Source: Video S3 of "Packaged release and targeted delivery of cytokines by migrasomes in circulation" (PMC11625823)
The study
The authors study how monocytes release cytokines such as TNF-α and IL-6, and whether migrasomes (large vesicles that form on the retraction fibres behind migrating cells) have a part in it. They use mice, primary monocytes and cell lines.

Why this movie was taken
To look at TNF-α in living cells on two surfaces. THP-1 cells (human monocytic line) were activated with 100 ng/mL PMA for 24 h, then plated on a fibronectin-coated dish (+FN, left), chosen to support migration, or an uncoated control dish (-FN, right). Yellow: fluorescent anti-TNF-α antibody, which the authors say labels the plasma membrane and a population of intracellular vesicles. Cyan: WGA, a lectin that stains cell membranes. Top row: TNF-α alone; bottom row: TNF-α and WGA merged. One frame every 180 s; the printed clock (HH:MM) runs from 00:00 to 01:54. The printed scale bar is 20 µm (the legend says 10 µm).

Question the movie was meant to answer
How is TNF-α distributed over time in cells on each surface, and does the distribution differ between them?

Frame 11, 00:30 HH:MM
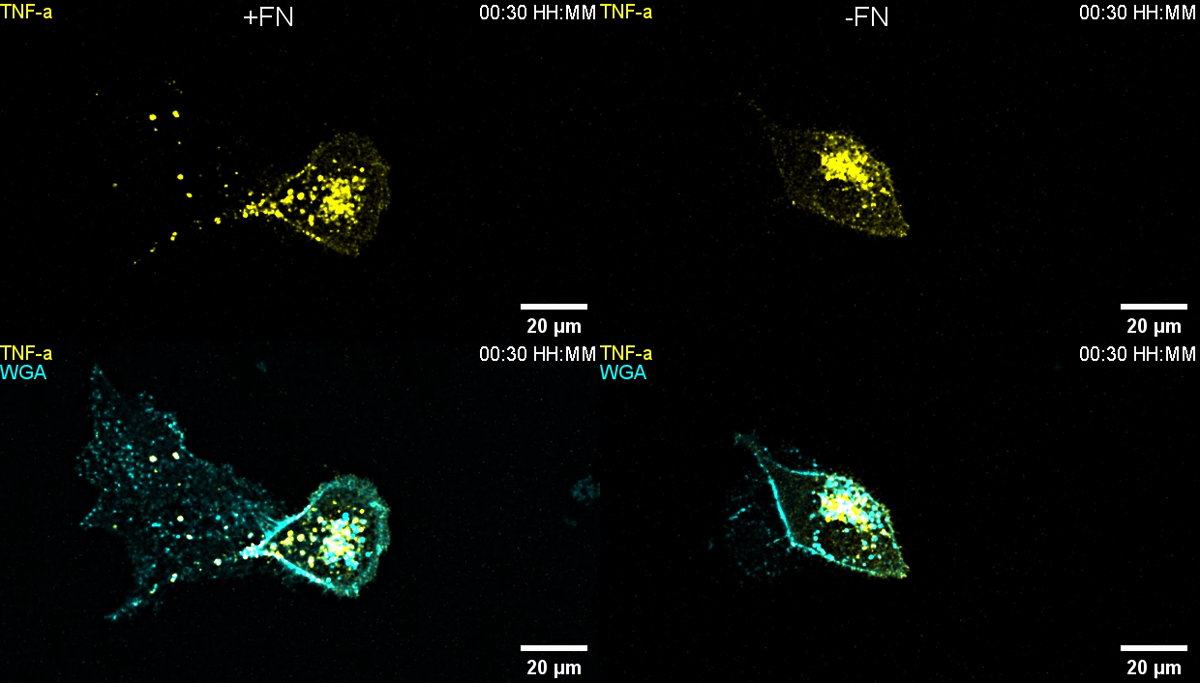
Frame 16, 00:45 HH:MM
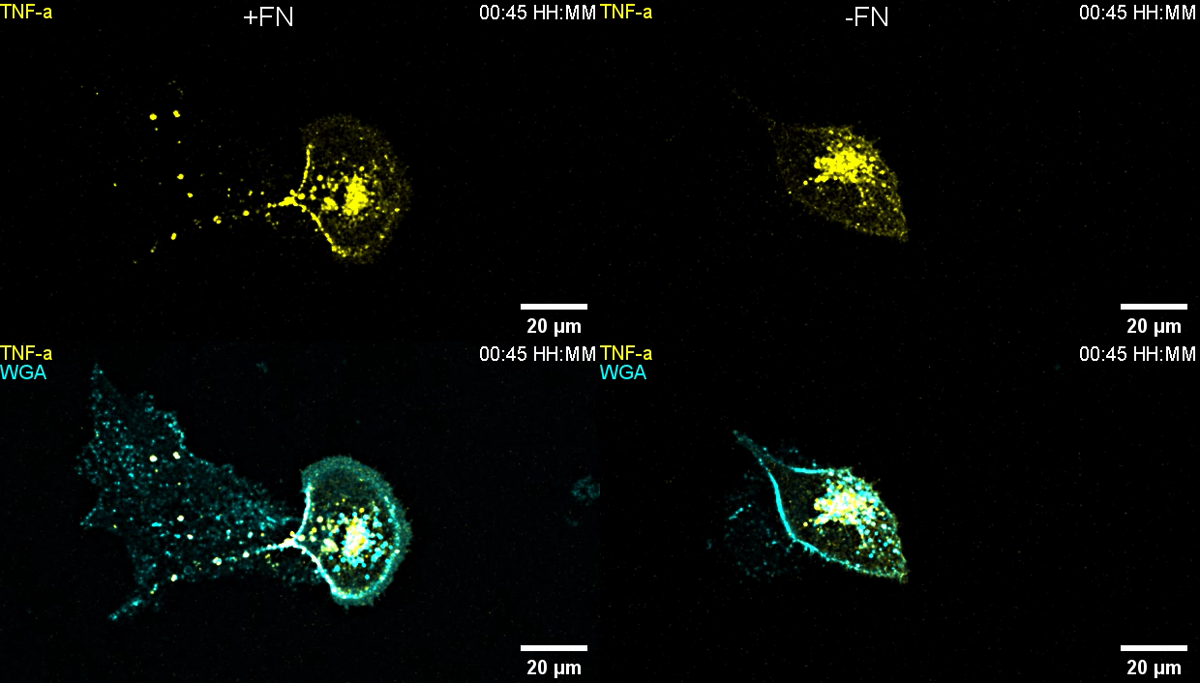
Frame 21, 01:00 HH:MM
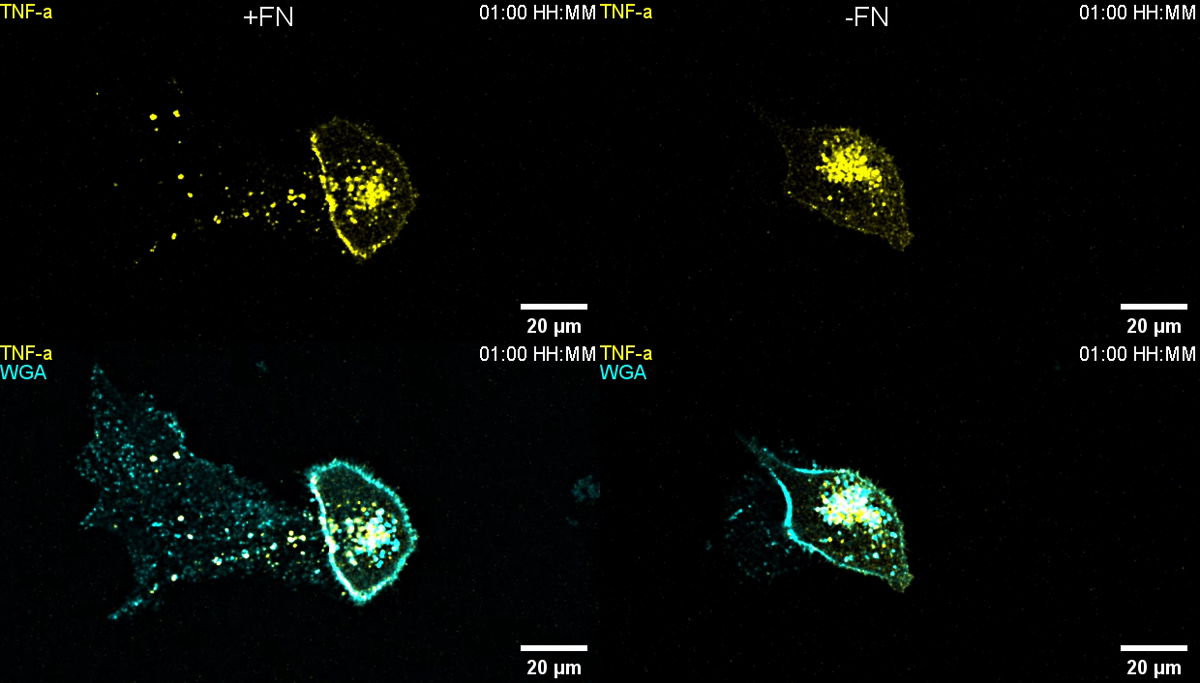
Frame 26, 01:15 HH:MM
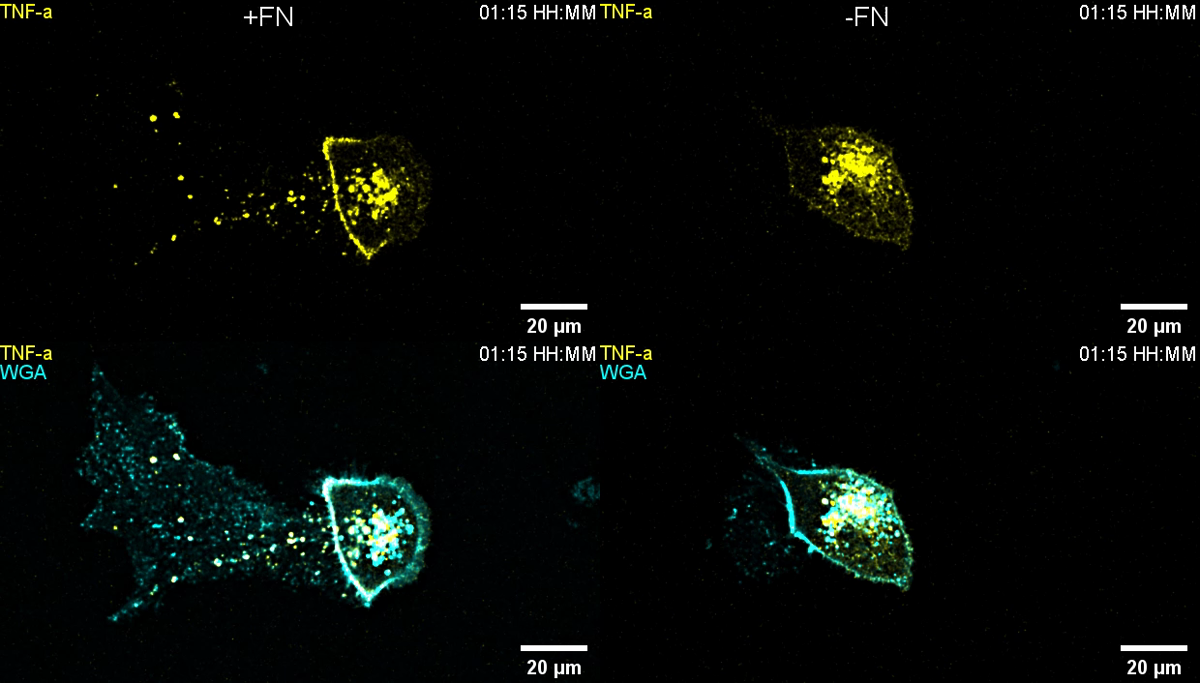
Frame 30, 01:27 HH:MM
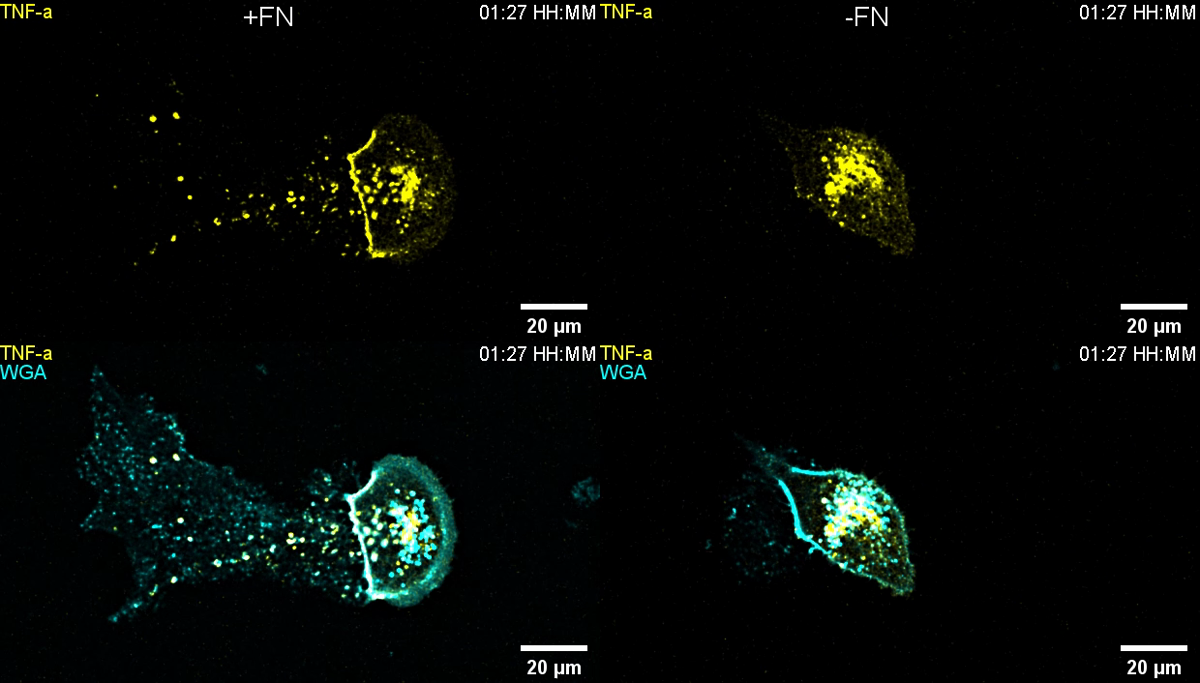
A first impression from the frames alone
TNF-α vesicles stop on the dish inside the cell and are released when the rear edge passes over them. Seen: several TNF-α/WGA-positive vesicles keep fixed dish positions while still inside the cell outline, then lie outside once the rear withdraws. One tail vesicle is held from about 00:21 until release near 00:57, and others are held from 01:21-01:30 until passed at 01:39-01:54. The main TNF-α pool moves forward with the cell. Established: migrasomes are described as swelling on exposed retraction fibres. Inference: some trail cargo may be selected beforehand by anchoring at ventral adhesions, or may already be membrane-enclosed structures under the cell. Either would be a capture-and-leave route rather than budding on a bare fibre or directed delivery.

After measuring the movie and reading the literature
Some parked TNF-α vesicles are left behind
In one crawling immune cell, TNF-α vesicles near the back stayed over fixed spots of the dish while the cell moved on, and after the rear edge passed 15 of them, 4 to 7 (depending on how strict the match is) still had a spot in the same place.

This rests on one cell. No anchor marker, depth information or surface quenching exists in these movies, so the proposed cause cannot be tested, and the other movies are too sparse in time to test a repeat.

A migrating THP-1 cell on fibronectin leaves a trail of TNF-α puncta. The first reader proposed that vesicles stop over the dish while inside the cell and are released when the rear edge crosses them. The standing still is real and affects the whole rear strip. Release in place is real for some vesicles only.

I traced the rear edge in frames 20-39 and asked how the TNF-α pattern moves at different distances inside it. From about 1 to 8 µm inside, it stays fixed to the dish in 18 of 18 successive frame pairs, although the edge advances up to 7 px per frame; the main pool shifts forward as a mass. With background removed the strip correlates 0.82 with itself in dish coordinates and 0.06 in cell coordinates, and 0.71 after 9 minutes, so quick replacement by other vesicles is unlikely. In that repeat the pool favours neither frame (0.28 and 0.30). The non-migrating cell shows less persistence (0.18-0.25), but that is one dim cell with a rough mask.

The named examples hold. The tail vesicle at x 301 is found in every frame from 6 to 24, is passed at about frames 18-19 and remains. A late vesicle at x 384 is fixed from frame 28, lies under the edge at 34-35 and stays behind; its site was dark before the cell arrived. A neighbour at x 286, held equally long, was not retained.

Of 15 vesicles held until the edge came, 4 have a match within 0.6 µm afterwards and 7 within 0.9 µm, against 4% and 14% by chance; 8 have none, two of these with only one or two frames to judge. Looking back, 9 of 24 deposits had a same-place precursor and 15 did not. Being parked is not sufficient for being left behind and is not shown to be necessary.

The stopping event was not measured. Cytoplasm at the rear may simply stand still; WGA structures are locked too, which fits. Ventral anchoring or structures already enclosed beneath the cell would look the same.

The paper reports rear polarization and entry into migrasomes, without tracks. The nearest work, from the same group, saw carrier clusters accumulate at fibre bases and sometimes stay on fibres. What remains new is individual puncta fixed to the dish well inside the edge, with counted fates.

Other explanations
1) Passive standstill: rear cytoplasm and adherent cortex do not flow, so vesicles sit without a tether until swept up or trapped. For: WGA structures are locked too; 8/15 are not retained. Against: nothing decisive. Probability 0.45.
2) Structures on the outer ventral membrane or already enclosed by plasma membrane, seen through the cell. For: dyes were applied to living cells; fixed position. Against: some puncta appear to be carried by or merge with the edge. No z data. Probability 0.2.
3) Successive different vesicles at one spot. Against: strip texture r 0.82 at 3 min and 0.71 at 9 min. Probability 0.05.
4) Old trail material under the cell. Against for the late case, whose site was dark at frames 1-8; not excluded for spots already covered at frame 1. Probability 0.05.
5) Published directed delivery to fibre bases and into migrasomes. Not excluded; may supply the 15/24 deposits without a fixed precursor.

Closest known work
Nearest, opened in passages: PMC11291916, same group, L929 cells. Myosin-5a carriers move to the cell edge, accumulate as clusters at fibre bases, stream into migrasomes, and 'in some cases, clusters of vesicles are left on retraction fibers when cells migrate away' (Fig. 3e). Same: rear accumulation and leaving behind. Left as new: individual cytokine puncta fixed to the dish up to about 8 µm inside the edge, with mixed fates counted, in one THP-1 cell.
PMC10397319 (opened in passages): PI(4,5)P2, integrin and Rab35 mark migrasome sites beforehand, but on retraction fibres and not as cargo vesicles under the cell body.
Abstract only: PMC5674152 and PMC9950420, PMC7806483.

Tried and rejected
Aliasing of successive vesicles: tested by texture correlation at lags 1-6. Stage drift: trail puncta. Old debris: rejected for the late case only. 'Deposits generally come from long-held vesicles': not supported, 15/24 have no same-place precursor and only 2/24 one held at least 5 frames. 'Held vesicles are released in place': not general, 8/15 fail. WGA rise at release as a sign of new membrane: inspected at six positions, no conclusion because of the bright rear membrane and saturation. Forward movement of individual pool vesicles: not resolved after background subtraction. The -FN comparison uses a rough mask on one dimmer cell, including vesicle-free areas, so it is only suggestive. Repeats in L929 movies: sampling too coarse.

